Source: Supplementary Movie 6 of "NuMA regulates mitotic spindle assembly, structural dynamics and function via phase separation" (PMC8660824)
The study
The authors use cultured human cells and purified proteins to ask how NuMA gathers at spindle poles, what physical state it is in, and how it affects the mitotic spindle.

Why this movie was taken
It is one of a pair testing how NuMA assemblies respond to 1,6-hexanediol, a compound used to probe whether assemblies depend on weak hydrophobic interactions; the companion movie shows cells without nocodazole. The cells are HCT-116 (NuMA-mACF line), with endogenous NuMA tagged with mClover (green, the only channel shown). They were treated with nocodazole, which depolymerises microtubules, and with 10% 1,6-hexanediol; imaging began immediately after the treatment. The paper calls the bright green NuMA spots in mitotic cells droplets. Single panel, many cells in the field, 29 frames. The legend says one image every 3 s, but the printed clock runs from 0 to about 2 min 23 s, or roughly 5 s per frame; which is correct is unclear. Scale bar 10 µm.

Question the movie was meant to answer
Does 1,6-hexanediol affect the NuMA signal in mitotic cells lacking microtubules, and if so how and over what time?

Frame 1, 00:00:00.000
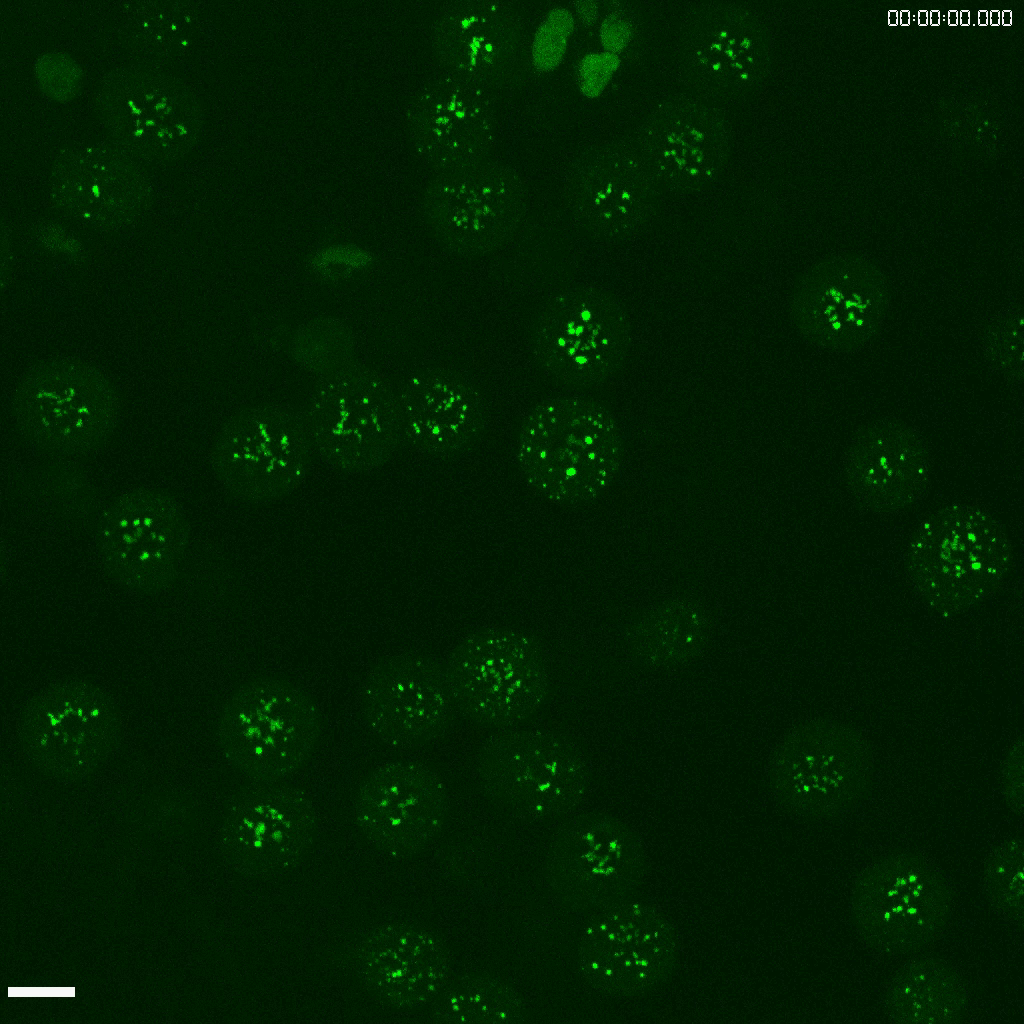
NuMA is a large coiled-coil protein stored in the nucleus during interphase. Once the nuclear envelope breaks down at mitosis, it enters the cytoplasm and gathers at microtubule minus ends. In other work it can reach those ends without dynein and then brings dynactin and dynein there, so that the ends are pulled into two focused poles (PMC5706958). A separate cortical pool helps anchor dynein that pulls on astral microtubules.

Nocodazole removes that microtubule scaffold, and in other work the spindle checkpoint then holds cells in a prometaphase-like arrest. That fits this field, where most cells are round, about 15 µm across, with faint NuMA-mClover throughout the cytoplasm and no paired poles. NuMA has nonetheless stayed concentrated, in many separate foci per cell, from barely resolved specks to bodies over 1 µm. Many cluster centrally, probably among or around the unlabelled chromosomes, while some cells also carry foci out toward the periphery. A few interphase cells serve as an internal reference, with NuMA filling the nucleus smoothly.

So an intact spindle is not needed to keep NuMA condensed. Short surviving microtubules cannot be excluded: in the authors' nocodazole movie with a tubulin probe, weak tubulin signal comes to overlap some NuMA foci several minutes after they form. Hexanediol has only just been added, so this is close to the starting state. If weak hydrophobic contacts hold the foci together, they should dissolve and the cytoplasmic signal should rise; a more solid or otherwise bonded assembly should persist.

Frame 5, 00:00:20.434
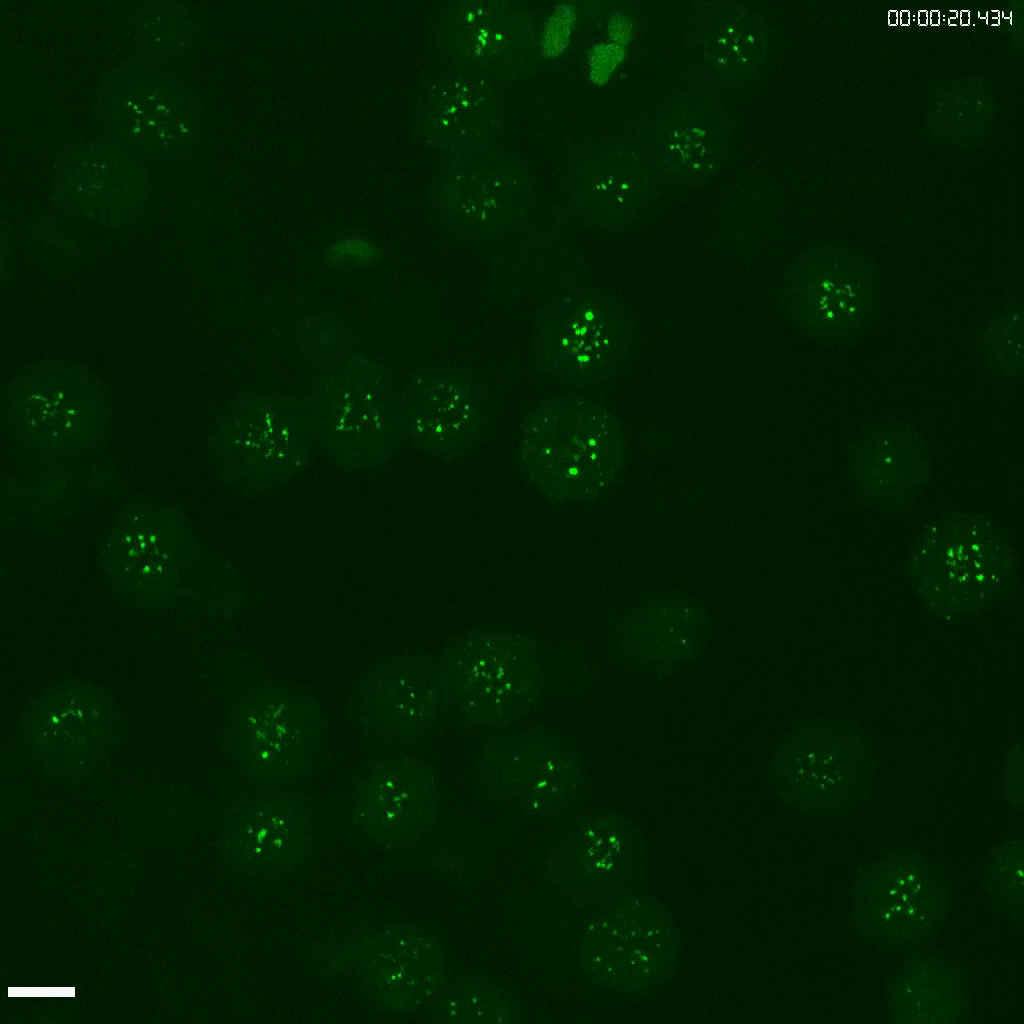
The NuMA foci have begun to shrink and disappear, and NuMA is rising in the cytoplasm at the same time, as expected if hexanediol is weakening the contacts that hold the foci together. About a third of the focal signal is gone by 15 s and more than half by 20 s. Over the same 20 s the smooth cytoplasmic signal climbs by roughly a fifth, so part of the lost NuMA is probably being released rather than merely leaving the focal plane, although a small focal shift could contribute.

Loss depends on size and place. Between about 10 and 20 s most of the dimmest foci vanish while about three quarters of the brightest persist; among small and medium foci, those near the cell edge go sooner than equally bright central ones. In the cell with scattered foci and large bodies, most small peripheral specks have faded while several micrometre-scale bodies remain sharp. Small foci have more surface per volume, and the peripheral pool is probably less stable or meets hexanediol first.

Central clusters persist in most cells but are sparser and dimmer. The brightest interphase nuclei dip and recover without steady loss, arguing against general bleaching so far. Other nuclei drift in and out of view, so the abrupt early losses in a few cells may be partly focal.

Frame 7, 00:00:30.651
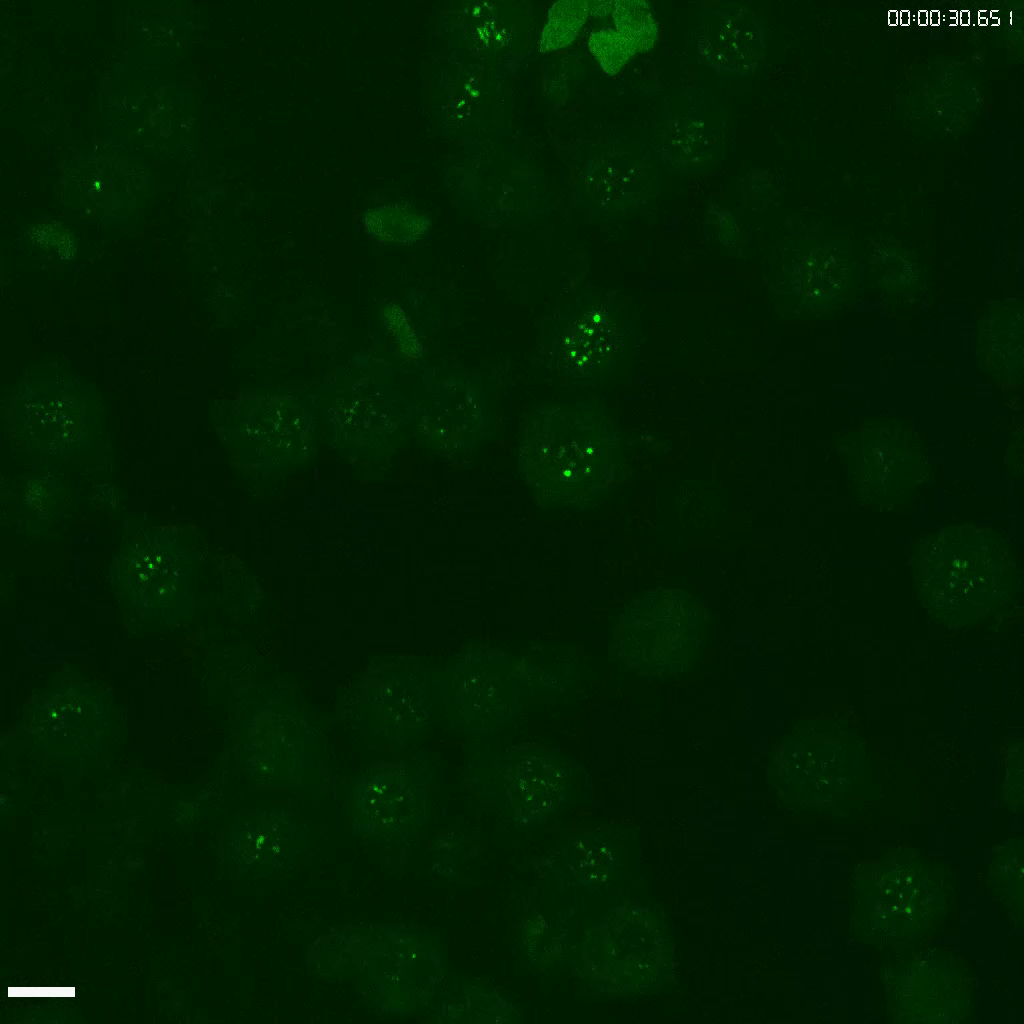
The NuMA foci are now dissolving in most mitotic cells, and faster than over the first 20 s. In the row of three neighbouring cells, bright central clusters dim steadily to faint specks. In the cell near the right edge, the peripheral foci are nearly gone and the central group is much weaker. Another cell has lost its last specks, leaving only smooth cytoplasmic NuMA.

The largest bodies still lag: two adjacent cells keep sharp, bright ones, though fewer, fitting gradual release from their surfaces as hexanediol weakens NuMA's contacts.

Interphase nuclei look larger and newly visible, so the focal plane has probably moved toward the substrate; a bright focus newly seen in one cell is probably part of that. Focus therefore exaggerates some losses, but not all, since cells of similar width still show dimmed clusters. Several cell outlines have become less round, from the lower plane or from hexanediol disturbing the cell surface.

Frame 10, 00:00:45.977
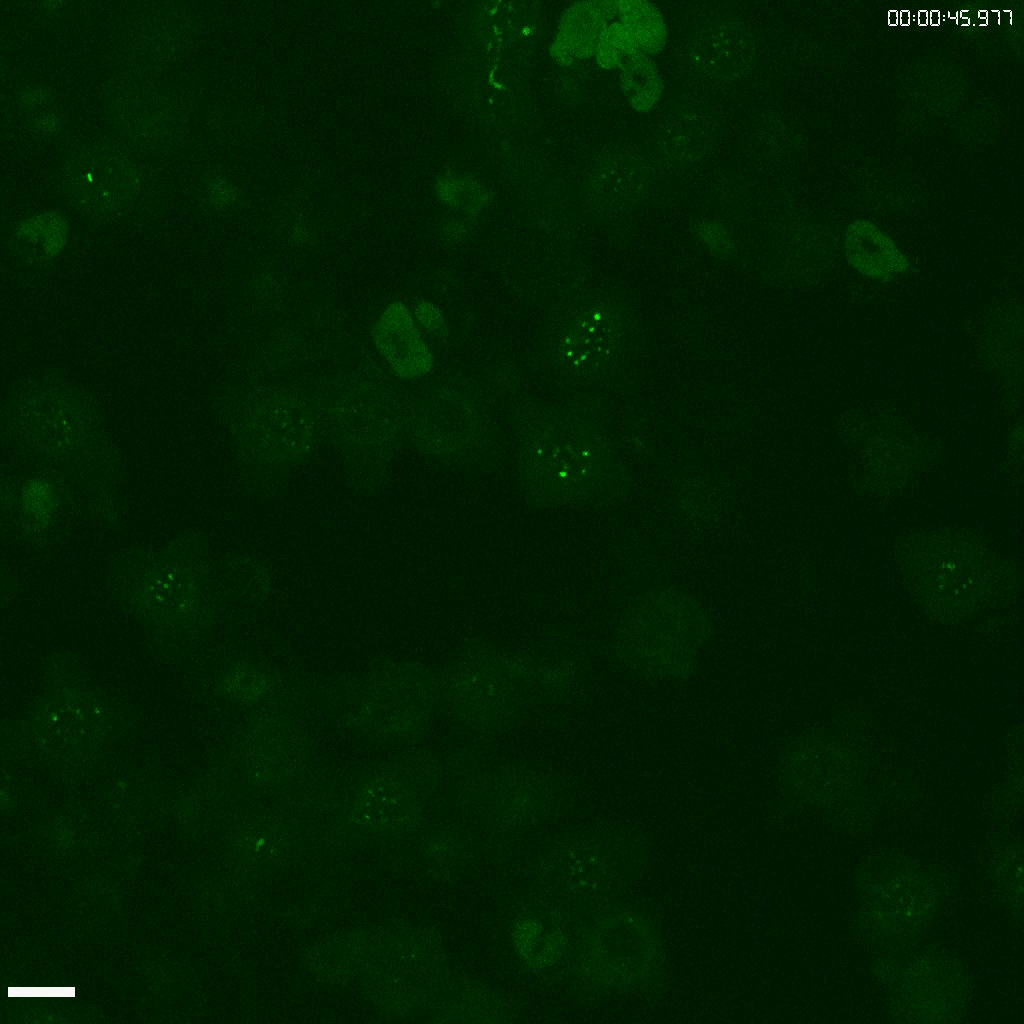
NuMA keeps leaving its foci, large ones included, and cells now differ mainly in how much remains. In the row of three neighbours, two cells lose nearly all their specks over this interval while the third keeps a dim cluster; most other mitotic cells hold only faint remnants. The two cells with the largest bodies retain them, but each cell loses about another third of its focal signal in these 15 s and the bodies visibly shrink in place. That is what steady release from larger stores would give, so size or tighter packing probably slows loss rather than stopping it.

The remaining NuMA is not always round. One cell keeps a bright, slightly oblong focus, and in two adjoining cells the foci are drawn out into a bent streak and specks strung along a line. Surface tension would round a free liquid drop, so these are probably stretched by cell deformation, attached to something, or partly solid. Mitotic cells also deform widely: outlines that were round now carry lobes, so hexanediol may be disturbing the cell surface.

Cytoplasmic NuMA, which rose over the first 20 s, is falling and is now below its starting level. Released protein may be diluted or leaking, since loss of membrane integrity is reported for hexanediol in other work (PMC8369800). More interphase nuclei have come into view, however, so the downward focal shift, now slowing, accounts for part of these losses.

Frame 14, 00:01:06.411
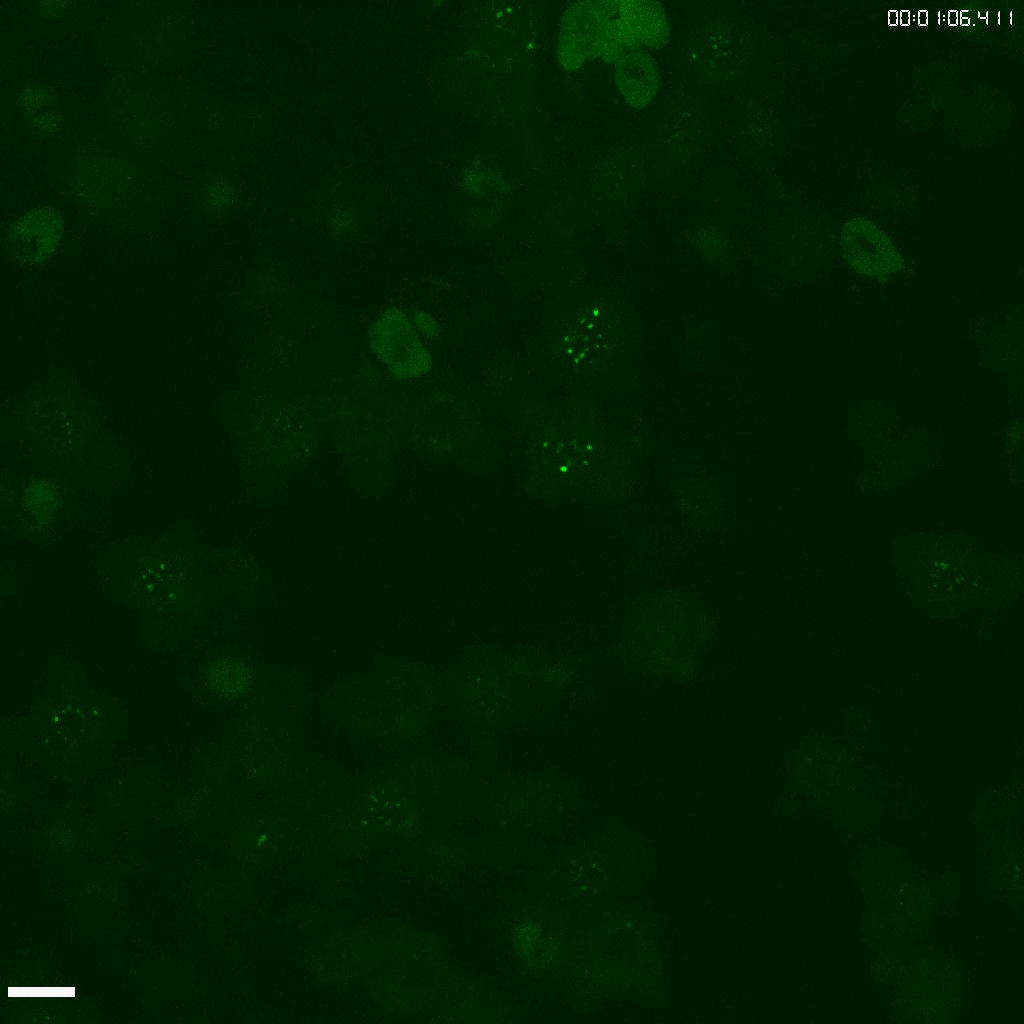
NuMA loss is slowing and leaving a resistant remainder, so hexanediol probably strips out a loosely held fraction first and leaves more tightly bound assemblies. The two cells with the largest bodies keep nearly the same foci in the same arrangement for 20 s, though the largest focus in one of them still loses about a fifth of its signal. No fusion is visible, but 20 s is short: in the authors' movie without hexanediol, one fusion takes place over tens of seconds. Several other cells keep small central foci too, so size alone does not explain resistance. Elsewhere dissolution continues: the row of three neighbours retains only sparse specks, and a cell near the lower right edge loses most of its cluster.

The cell with the oblong focus keeps it until about 56 s, then loses it within about 5 s, and loses a second focus in the next 5 s. That is too abrupt for gradual surface release. The large focus had also been visible at the start, absent at 5–20 s and visible again, so movement through the focal plane is the likelier cause. The streaks beside the interphase group break into fragments and then a few compact foci, which weakens the case for a rigid solid, though focus could contribute.

Cytoplasmic NuMA keeps falling. The interphase nuclei in sharp focus now hold their size while dimming by about a tenth, so the focal plane has largely settled and some of the decline is general bleaching or leakage.

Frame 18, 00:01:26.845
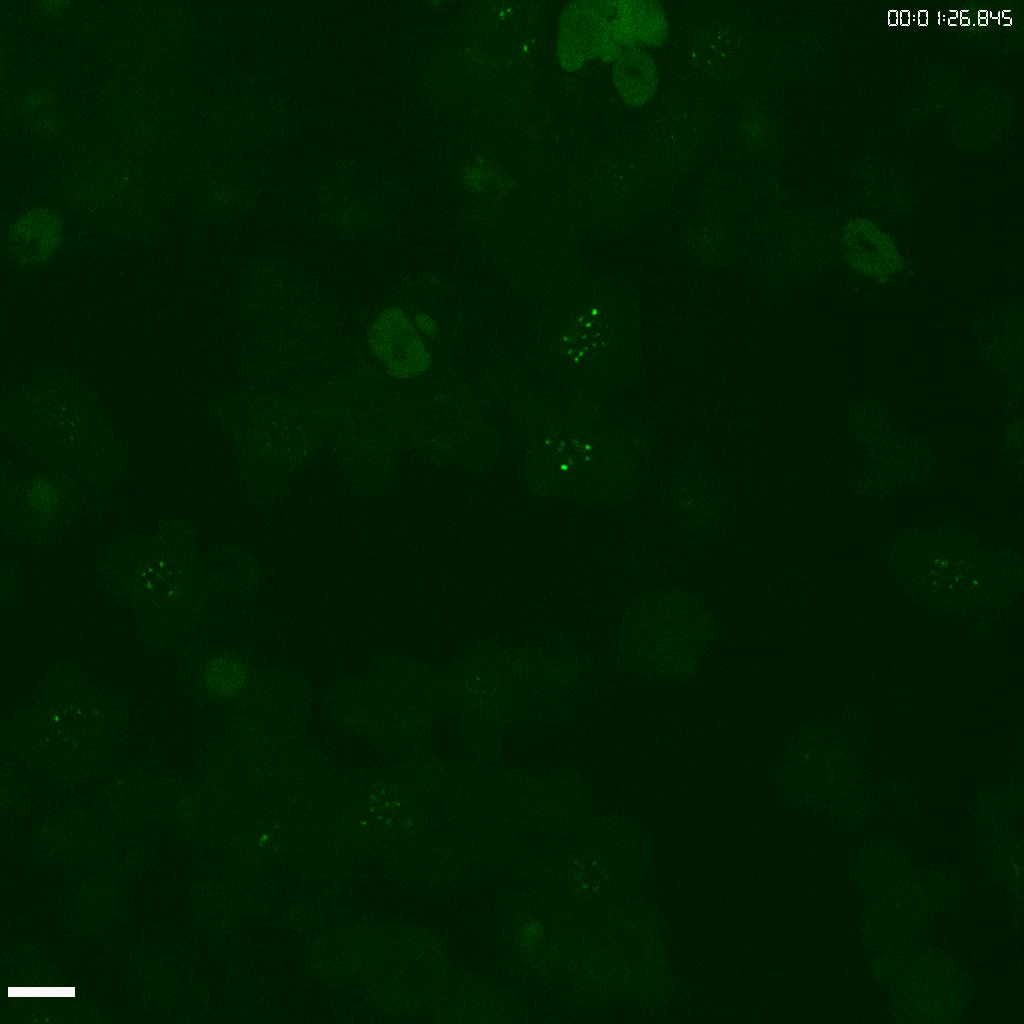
NuMA loss has slowed to a trickle, leaving a resistant fraction. The focal signal falls by about 14% over these 20 s, while the smooth NuMA in interphase nuclei falls by 7–12%. Much of the remaining decline is therefore probably bleaching or general protein loss, with only a little further dissolution. The two cells with the largest bodies have now held nearly the same pattern for about 40 s. Smaller foci also persist in several other cells, including the one near the right edge, so resistance probably reflects tighter bonding or packing, or less hexanediol reaching those assemblies, as well as size.

Loss is uneven even within a cell: toward the lower left, one cell keeps an arc of foci while those beneath it thin out. In the row of three, the remaining cluster holds until about 1:16, weakens by 1:21 and then becomes barely visible, a last-frame drop that could be focal.

The sharply focused interphase nuclei fade without shrinking, so the focal plane has stopped moving and recent losses are less likely to come from focus across the whole field. No fusion is evident, and cytoplasmic NuMA continues to decline.

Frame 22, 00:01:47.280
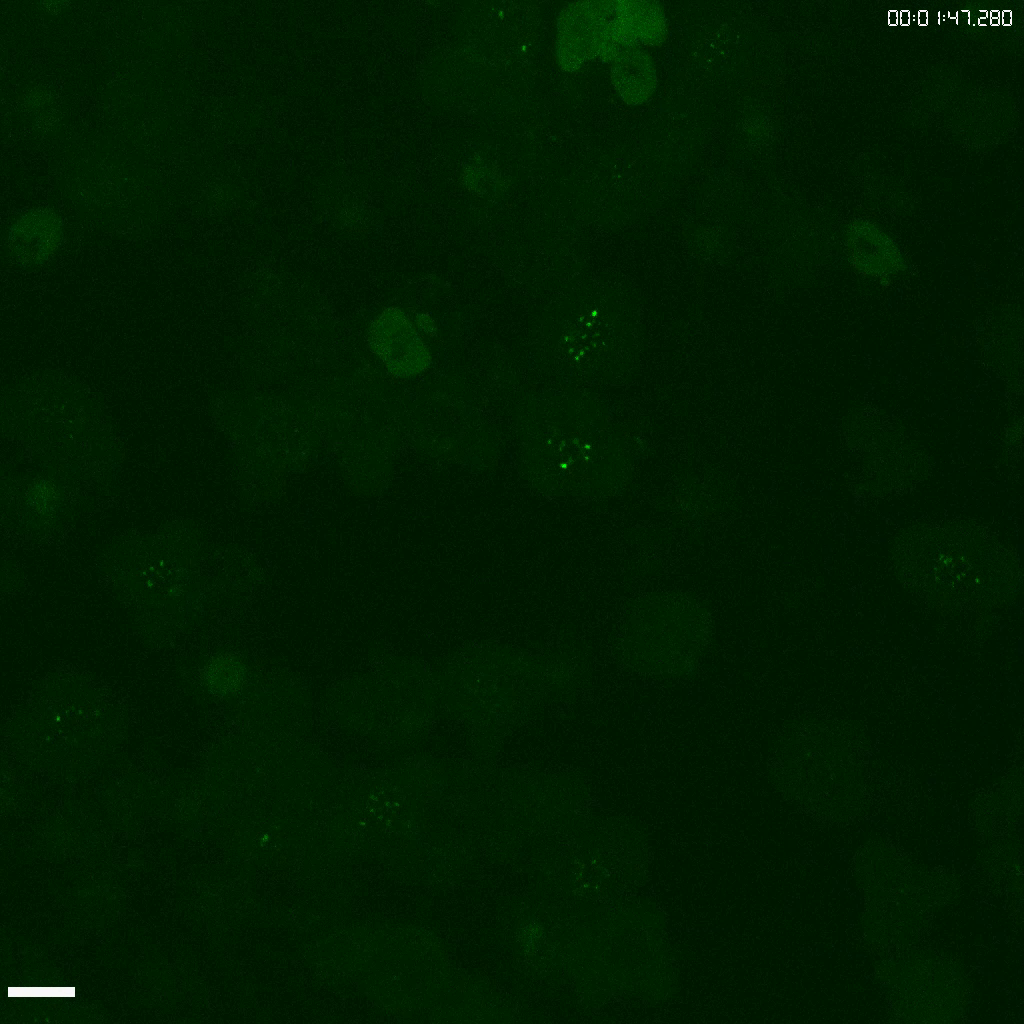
NuMA has nearly reached a plateau: what hexanediol could readily dissolve is largely gone. Each of the two cells with the largest bodies loses about 8% of its focal signal over these 20 s, no more than the 8–12% by which interphase nuclei dim, so the large remnants are probably no longer dissolving measurably. They keep almost the same foci in the same arrangement, now for about a minute, with no fusion. Without hexanediol, the authors show two NuMA foci fusing within about this time, so the stillness is at least consistent with tightly bonded or tethered assemblies. Hexanediol could also have stiffened the surroundings: at 5–10% it rapidly immobilises chromatin in living human cells (PMC7898662).

Weaker foci still thin out in the cells at the top of the field and in several toward the left and lower part. In the row of three, the dimmed cluster does not recover beyond a slight flicker, making a purely momentary focal drop less likely. A few specks sharpen in the cell near the right edge, probably through small focal shifts rather than new condensation.

Several mitotic cells that had become lobed now have smoother, rounder outlines, so the lobes have merged back or spread; the cell surface is still changing after NuMA has largely settled. Cytoplasmic NuMA continues to fall slowly.

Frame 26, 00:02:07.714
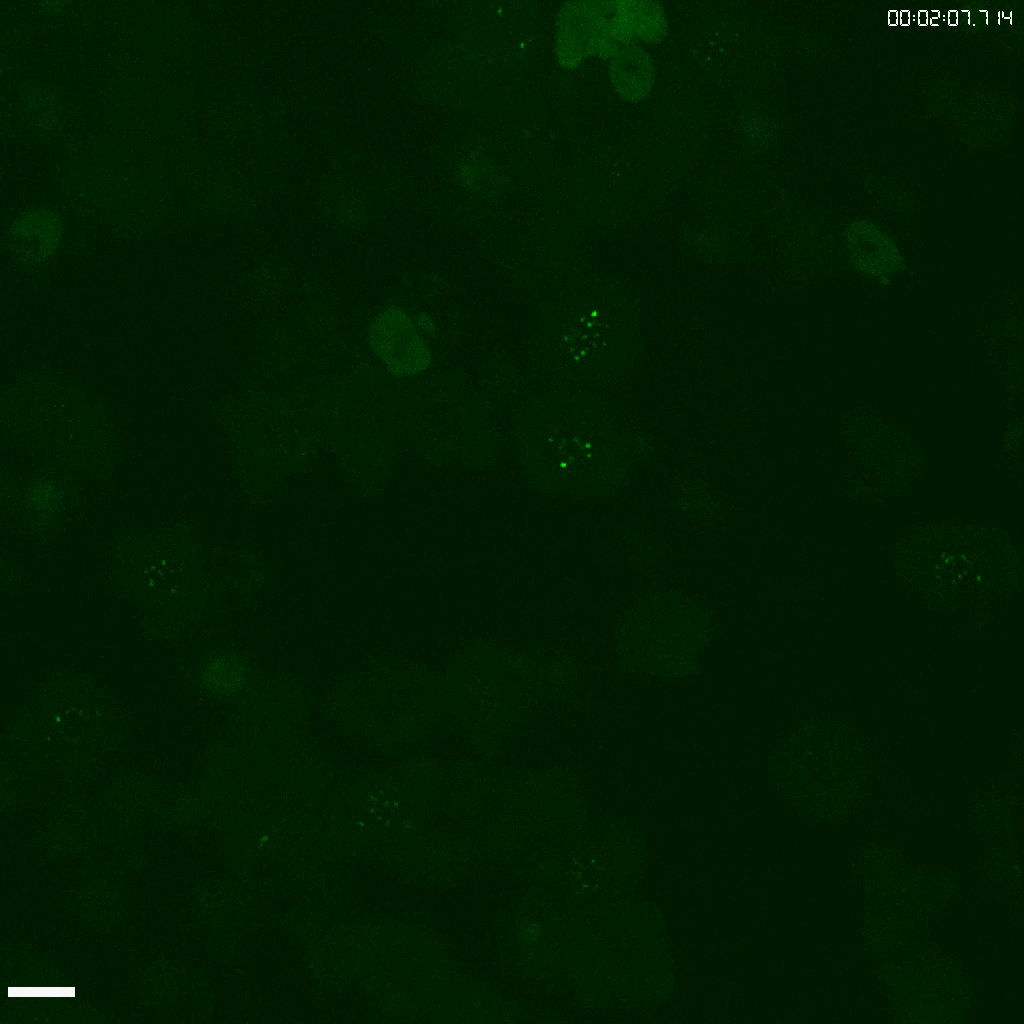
The NuMA assemblies have essentially stopped responding to hexanediol. The two cells with the largest bodies keep the same foci in nearly the same relative positions, now for about 80 s, and the smaller clusters near the right edge and on the left also hold. The foci dim by about 5–20%, depending on the cell, over these 20 s while interphase nuclei dim by about a tenth. Most of this late fading is therefore probably bleaching or general protein loss, with at most slow further erosion in some cells. If the survivors were the same loosely bonded material, they should have kept dissolving as fast as before, so they probably differ in bonding or packing, or hexanediol reaches them less well.

A few weak specks still dim in the cells at the top of the field and toward the bottom, and some of these probably just sink below detection as the signal fades.

The row of three neighbours keeps a faint diffuse cytoplasmic NuMA but does not rebuild its clusters, so nothing here suggests recondensation or recovery while hexanediol remains.

